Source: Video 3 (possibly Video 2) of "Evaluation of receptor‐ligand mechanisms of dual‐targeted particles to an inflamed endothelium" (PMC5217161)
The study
The authors coat 500-nm fluorescent polystyrene spheres with controlled densities of sialyl Lewis A (sLeA, a selectin ligand), anti-ICAM-1 antibody, or both, and test how they interact with inflamed endothelium in flow chambers, in living mice and in a computer model.

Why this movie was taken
It belongs to the series varying the density of sLeA alone. An exteriorised mesenteric vein (chosen veins 100-200 µm wide) of an anaesthetised 3-4-week-old female C57BL/6 mouse was treated topically with TNF-α; particles were injected through a tail vein catheter 3 min later and imaged for another 5 min. Particles carry about 20,000 sLeA sites/µm² (particle C) if Video 3, or 10,000 (particle B) if Video 2. Green is the fluorescence channel showing the particles; single panel, 25× oil objective, recorded continuously every 10 ms according to the methods. No clock or scale bar is seen in the supplied frames; the movie's frame interval is not stated.

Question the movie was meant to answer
How do particles bearing only sLeA behave at the wall of an inflamed vein under blood flow?

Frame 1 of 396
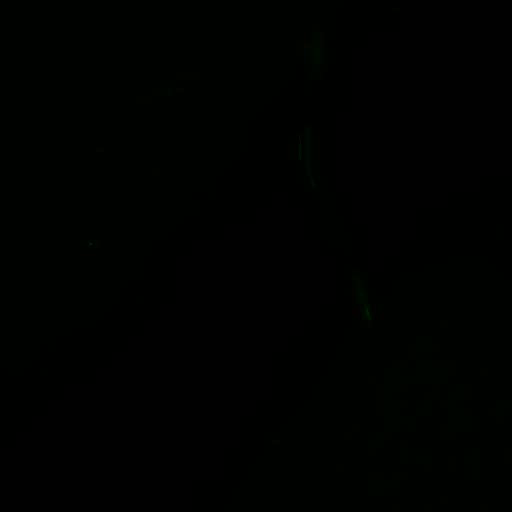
The system is a mesenteric vein whose endothelium has just been inflamed with TNF-α, carrying 500-nm spheres that imitate one part of a leukocyte's adhesive surface. In inflamed venules generally, endothelial selectins catch passing leukocytes through fast-forming, fast-breaking bonds, so the cells roll; firm arrest usually needs integrins binding ICAM-1. These spheres carry only sLeA, so the experiment asks whether selectin bonds alone can slow or hold them against blood flow. Within minutes of stimulation, the available selectin is probably mostly P-selectin released from endothelial stores, helped by surgical handling, because E-selectin usually takes hours to synthesise. Red cells also matter, since their collisions can push small particles toward the wall or knock them away.

At this moment the vein shows little evidence of particle capture. The broad dark diagonal band is probably its lumen, where blood absorbs light, flanked by faintly fluorescent mesentery. No discrete spheres line its edges. A few elongated signals lie in a line across the band, and could be a tissue fibre, a smaller vessel or particles blurred by motion; one compact spot lies outside it. A single frame cannot separate flowing, rolling and bound particles, so adhesion remains unproven.

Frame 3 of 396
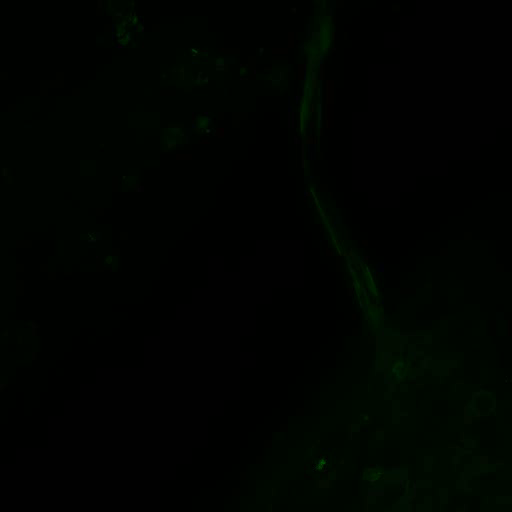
Blood is now carrying particles through a narrow vessel that crosses the dark band. The streaks along it rearrange from frame to frame and merge into an almost unbroken, slightly curved line, as expected of spheres moving within each exposure rather than of a fixed tissue fibre. The band itself is still almost free of particles, which fits a vein lumen that the injected bolus has not yet reached: particles from a tail vein pass through the heart and arteries before they drain into mesenteric veins, so smaller upstream vessels may show them first. The narrow vessel's lower end meets diffuse signal at the band's far side. It may empty there or pass at another depth, and its flow direction is unproven. Spots and haze in the tissue on both sides are probably particles arriving in small vessels of the mesentery or fat. More particles are probably arriving with the injected bolus, though video compression may exaggerate the diffuse brightening.

One faint spot beside the band stays nearly in place through all three frames, so it could be held or trapped, but three frames of unknown spacing cannot show arrest. The larger patches and the ring could be out-of-focus particles, aggregates, or spheres attached to blood cells.

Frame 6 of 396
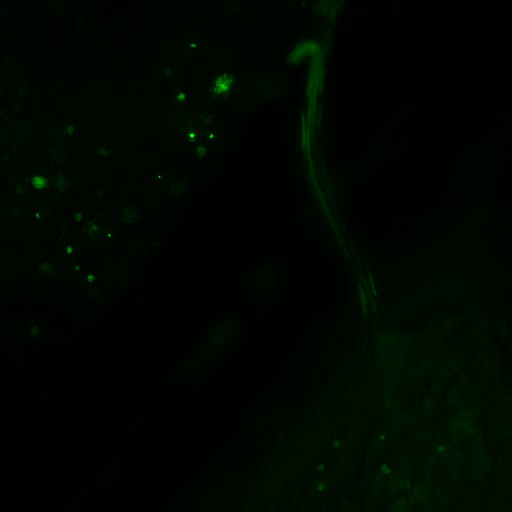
More particles are now travelling through this microcirculation, and where they travel sets how fast they move. In the narrow vessel, several parallel streaks follow the curve of the wall, as expected of laminar flow carrying spheres a long way within one exposure. In the tissue flanking the band most particles stay compact, so they move far more slowly, and they become noticeably more numerous on the side with the new clusters. Slow passage through capillaries, where red cells move in single file, could explain this, as could brief sLeA–selectin bonds. Most spots do not keep their positions between frames, which argues against widespread firm capture. One spot in the opposite flank has held its place since it appeared, so it is the best candidate for holding, by bonds or by trapping.

A short side branch has also filled at the narrow vessel's upper end, probably connecting it to the flank, though flow direction remains unproven. Two blurred, elongated signals have appeared within the dark band, lying along its axis. They are probably the first particles reaching the vein itself, out of focus.

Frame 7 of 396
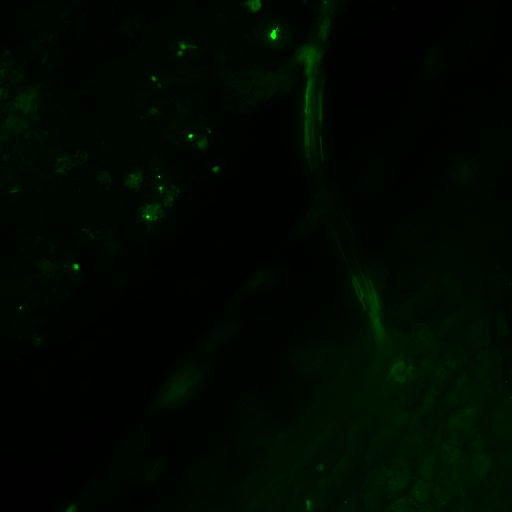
Most particles are still passing through rather than being captured. In the flank where particles had become more numerous, compact spots and clusters are almost entirely replaced, and most of those in the opposite flank have gone. A few persist: the earlier candidate there, plus two small spots in the more populated flank that hold position against this turnover. Selectin bonds could be holding these few, but so could stagnant flow or entrapment, and bonds lasting one interval could still break.

In the narrow vessel, particles still streak along the wall's curve. Its side branch now gives way to a broad, faint patch reaching toward the flank, and a new cluster lies just beyond its lower end, consistent with both ends being open, though direction remains unproven. Several elongated, blurred signals now line up along the dark band near one edge, strengthening the reading of the band as the vein, with its blood flowing below or above the plane of focus. The flanks are then mesenteric tissue, and the compact spots in them probably sit in its small vessels.

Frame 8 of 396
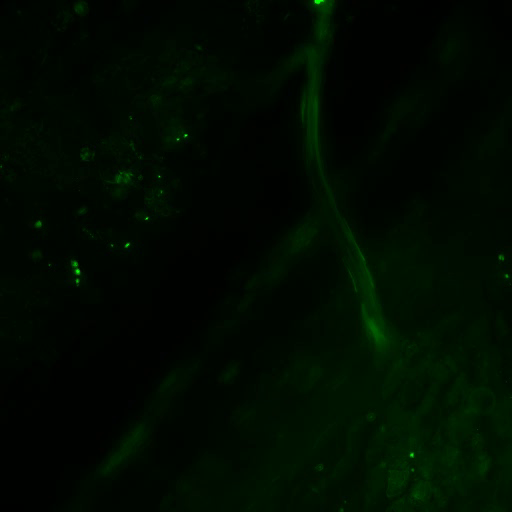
Particles are still moving rather than accumulating. In the narrow vessel, streaks now run nearly unbroken through its middle, which was almost empty a frame ago, so its particle supply comes in pulses but the vessel stays open. In the dark band, blurred signals stretch along its axis up to the narrow vessel, and a fainter one continues that line beyond it. Particles are therefore probably flowing through the vein at another depth and passing the narrow vessel rather than turning into it, although a junction is possible. Rounded outlines in one flank suggest fat, whose small vessels could carry the compact spots.

In the populated flank, most large clusters have gone, but several small spots remain in or near their earlier positions, as does the long-standing spot opposite. sLeA–selectin bonds could hold or slow them, but so could capillary trapping, which is likelier because these spots lie outside the vein.

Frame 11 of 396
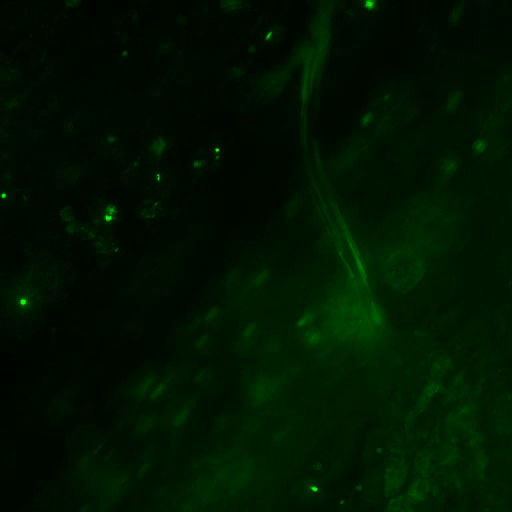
The vein is now carrying many more particles, but shows no clear capture. Blurred, elongated spots have spread from a few lines to much of the band, on both sides of the narrow vessel. They share the band's axis and are replaced from frame to frame, as expected of spheres drifting with blood through a broad vein, mostly out of focus. Their streaks are shorter than those in the narrow vessel, suggesting slower flow.

The narrow vessel still carries fast particles, and a diffuse cloud has built up at its lower end. It could be a tributary emptying there, but overlap at another depth would look similar, and flow direction remains unproven.

In the populated flank, most compact spots have turned over, yet one small spot has stayed put since frame 6. Opposite, the long-standing spot is still in place, though fainter, and a brighter one has lodged beside it within the last two frames. Selectin bonds or trapping in small vessels could hold these few.

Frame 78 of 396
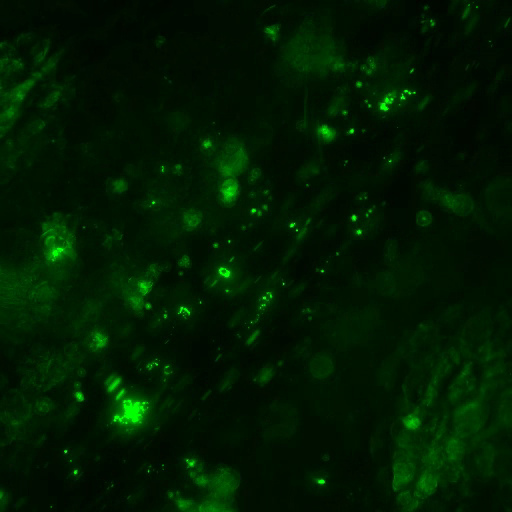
Particles are now interacting with the vein wall, but mostly slowing rather than stopping. Sharp clusters have replaced the blurred streaks along the vein, and over the latest frames they creep the same way along its axis while other spheres streak past or are replaced. Fast-breaking sLeA–selectin bonds near the wall would produce this slow rolling: one cluster creeps at about one-sixteenth the speed of a very bright body passing it, which is probably a free-flowing aggregate. Clusters pause and advance, mostly independently of others upstream or downstream, so local bond formation and failure probably cause more of the stop-and-go than shared changes in flow. Of about 80 spots well inside the vein, only one keeps its place through ten frames. A focal shift toward the wall may exaggerate the increase in particles near it.

Many clusters keep several spots together as they travel. They are probably aggregates or spheres riding on leukocytes, in which case the cell's own adhesion could cause the rolling.

Two flank spots present since frame 11 have shifted only with the tissue, so they are held, probably trapped in small vessels, because spots also hold outside the vein in the study's control-IgG movie. A new patch in one flank also stays put. The narrow vessel still carries occasional streaks. My earlier reading of no clear capture no longer covers this vein.

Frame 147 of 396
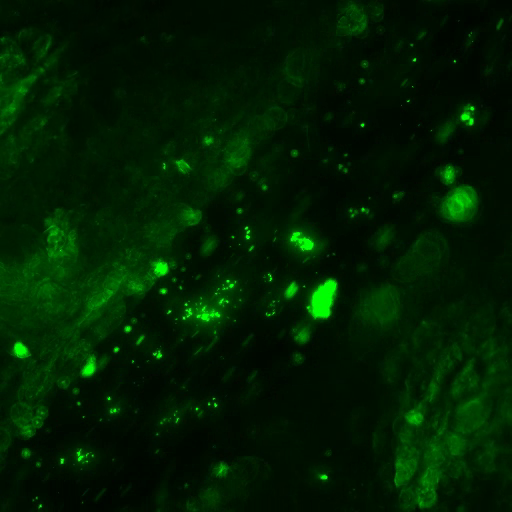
The sLeA particles still roll and let go far more often than they arrest, and the largest clumps hold least securely. Over the latest frames, in-focus clusters creep along the vein's axis. The biggest clump crept beside them, stretched, then apparently leapt ahead and was gone within a frame, leaving small spots creeping behind. Its neighbour barely sped up, so a flow surge alone cannot explain the jump. Probably its bonds failed: drag rises steeply with size, while few of its particles touch the wall. Another large clump accelerates past slow clusters. Platelets or leukocytes might bind these clumps together through their own selectins, but neither is labelled.

Some signals do stay put. A bright spot and several small ones line one vein margin without moving with the flow, and the bright one seems new since frame 78. Older flank spots also remain. These could be selectin-held or trapped, but they are a small minority; several brighter patches from frame 78 have faded or left.

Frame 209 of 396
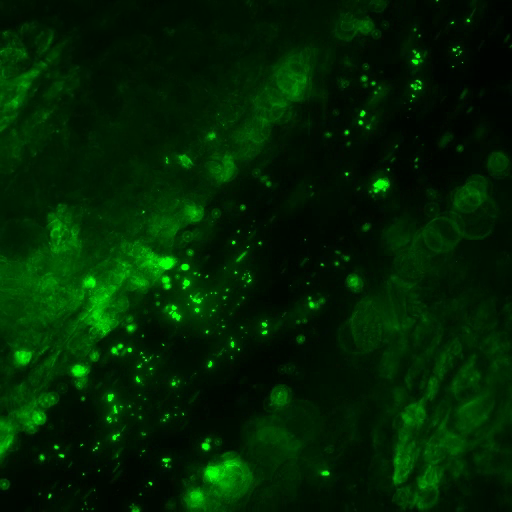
Firm holding has become commoner along one margin of the vein, while particles farther into the lumen still mostly roll. Beside the bright spot noted at frame 147, several compact bodies now hold their places while neighbouring small spots creep slowly and clusters farther in pause, then advance. Through ten frames, nearly half the spots near this margin stay put, against about a quarter farther in, where only about one in fourteen did at frame 147. Repeated sLeA–selectin bonds could hold more particles where near-wall flow is slow or selectin is dense. Earlier arrivals might also create recirculation or catch followers. Trapping outside the lumen and a focal shift toward this wall remain alternatives, so I cannot count the whole increase as new binding.

The largest clumps still hold poorly: one crept, leapt downstream and left view, strengthening the idea that drag overcomes its bonds. A ring-like cluster ahead of it held still for about four frames, let go in one step, then rolled on as a compact group, while small spots just upstream of it stayed fixed. Its spots staying together suggests particles decorating a leukocyte, though no cell is labelled. Streaks persist, so blood still flows. My view of stationary signals as a small minority no longer fits this margin.

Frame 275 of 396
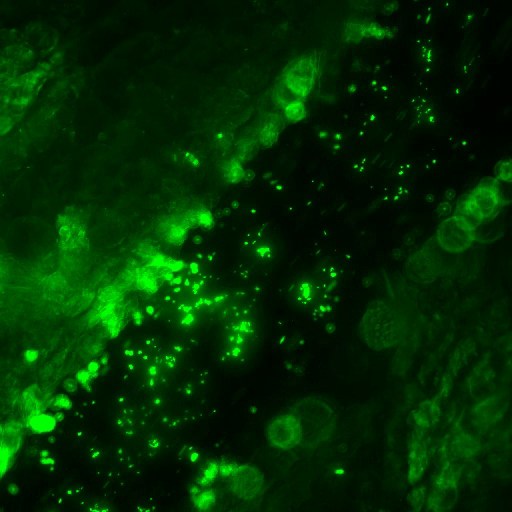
Holding now extends well beyond the vein margin onto the adjoining wall surface. Several small groups, including a short row of spots, move only back and forth with the tissue, as the large bright margin body does, so the vein wall probably holds them against flow. Of the spots farther into the lumen, more than a third now keep their place through ten frames, against a quarter at frame 209. sLeA–selectin bonds may be accumulating as more particles arrive, but ten frames cannot prove lasting arrest.

Rolling can end in either outcome here. One multi-spot cluster rolls in, stops beside the held row and stays there through the latest frames. Another slows close by for about four frames, then pulls away along the vein. Probably such clusters meet denser selectin, slower flow or earlier arrivals, and a carrier leukocyte could add its own adhesion. A larger clump instead creeps, accelerates past them and leaves, again suggesting that drag defeats its few bonds.

The bright margin body looks much brighter than at frame 209, perhaps because it has collected particles. However, the probable fat cells outside the vein are also sharper, so refocusing may exaggerate the accumulation.

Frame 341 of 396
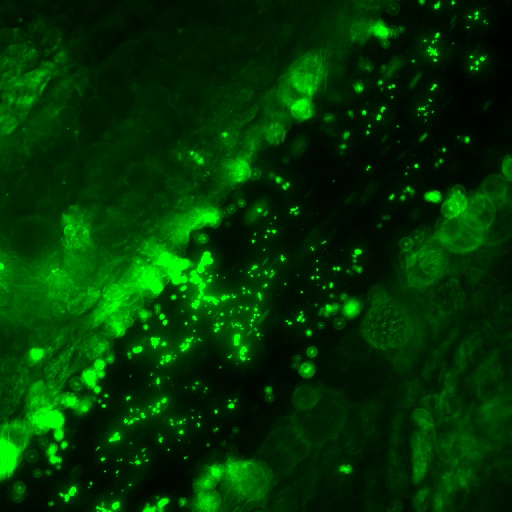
Holding is now more durable and more widespread, while rolling and free flow continue alongside it. The branched row of spots on the wall surface and the paired clump beside it keep their arrangement through the latest frames. The clump lies where the rolling cluster stopped near frame 275, so that arrest probably left lasting attachments. These groups outlast single sLeA–selectin bonds, probably because many bonds share the load and rebind before all break. More spots now lie in and around them, and just over half of those well inside the vein keep their place through ten frames, against over a third at frame 275. Local slow flow, dense selectin or already-held particles may favour further capture. Leukocytes or platelets could contribute but are unlabelled.

Compact bodies also persist near the opposite margin, though refocusing could have revealed some. Holding is not universal: one compact body creeps along the held chain at the margin over the last few frames rather than joining it, and the cluster that pulled away at frame 275 is no longer recognisable. Smaller groups still creep, and streaks pass the held ones, so blood is flowing and general stagnation cannot explain the holding.

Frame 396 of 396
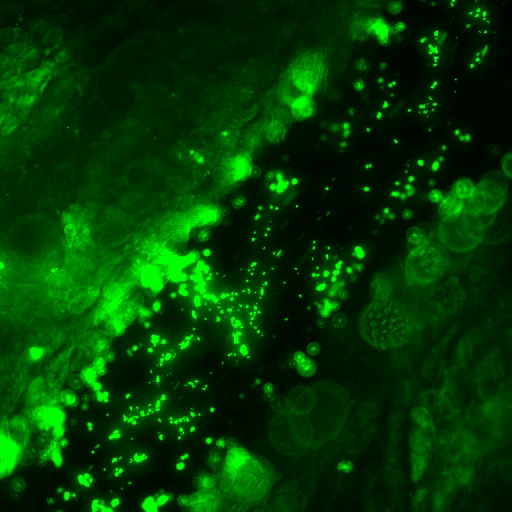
By the end, the inflamed vein holds many particles through lasting contacts while larger bodies still roll and let go. The branched group and its paired clump keep their frame 341 arrangement, so many bonds probably share the load on each. About two-thirds of the spots well inside the vein now stay put through ten frames. Holding has also grown toward the opposite margin, where scattered spots have become a dense group and a large round body has gained a neighbour. Both hold through the latest frames. Refocusing, suggested by the altered fat-cell outlines, may add to the apparent gain.

Along that margin, a large body creeps along the vein for several frames and is then gone from one frame to the next, so its few wall bonds probably failed under drag. A loose cluster seen inside the vein at frame 341 has also rolled away. The bright blurred body near the dense group at that time was in place for only one frame, so it was passing rather than held. Short streaks show blood still flowing.

So particles carrying only sLeA can roll, release and stay held here, but without selectin blockade or labelled blood cells, this movie cannot show that sLeA–selectin bonds do all the holding.

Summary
TNF-α-inflamed endothelium held more sLeA particles as the movie went on, while blood carried others past. Times are frame numbers, because no frame interval is given. In frames 1–11 particles streaked through a narrow vessel crossing the vein, then spread along the vein without clear capture. By frame 78 clusters crept, paused and advanced, as expected if sLeA–selectin bonds form and break quickly near the wall. From frames 147 to 275 held bodies built up along one margin, then on the adjoining wall surface. By frames 341–396 branched groups kept their arrangement and the opposite margin had gained bodies, while others still rolled, left or streaked past. Well inside the vein, the share of spots keeping their place through ten frames rose from about 1% at frame 78 to 7% at 147, 25% at 209, 37% at 275, 56% at 341 and 64% at 396.

In the kymograph, which samples one stretch at that first margin, persistent signal begins near frame 100 and brightens again around frames 185, 220 and 275. It sways with the tissue instead of streaming away. Many bonds sharing the load could explain lasting holding, but refocusing, and slow tissue drift that carries glowing bodies onto the sampled line, may exaggerate the gain.

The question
Partly answered. On this inflamed vein, particles said to carry only sLeA pass freely, roll with pauses, let go, or stay held. Frames 78 and 147 best show rolling and release; frames 275–396 show lasting holding. Individual holds can be temporary: a ring-like cluster stood still for about four frames near frame 200, then released, and another cluster slowed near frame 270 and then left. The lower kymograph track that ends near frame 265 is not a release: the tissue carried that body off the sampled line, and it is still held at the end.

The study's control-IgG movie shows almost only streaks inside the vein, with two or three held spots at a time, which supports a role for sLeA in the holding seen here. Most spots outside its vein also stay put, so holding in the surrounding tissue does not need sLeA. That control is a different vein and only 91 frames long. The movie listed at half this sLeA density also holds few spots inside the vein. One vein each, with different focus and particle supply, cannot establish a density effect, and the file numbering leaves some doubt about which density is which. Without selectin blockade or labelled blood cells, the movie cannot show that selectin does all the holding. Saturated signal prevents counting individual particles in the brightest groups.

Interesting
1. Held particles accumulate in patches beside earlier ones, especially along one margin (frames 209–396). Around frames 271–275 a rolling cluster stops beside a held row, where a clump then remains. Dense selectin, slow flow or capture by earlier arrivals could cause this. I am fairly sure of the patchiness, less of its cause. Labelling P-selectin and mapping flow, then comparing capture beside held particles and on bare wall, would separate these.

2. Several multi-spot clusters travel as units, including a ring that paused and then rolled on between frames 200 and 209. Leukocytes carrying particles could do this, using their own adhesion, but aggregates could too; confidence is low. Labelling leukocytes and platelets, or depleting each, would test it.

3. Some large clumps creep, then leap away while smaller neighbours keep rolling or stay held (frames 147, 209 and 275). Drag may outgrow the few contacts a clump makes with the wall. I am moderately confident, though flow surges could contribute. Sorting clumps by size and measuring release under stepped flow in a chamber would test it.

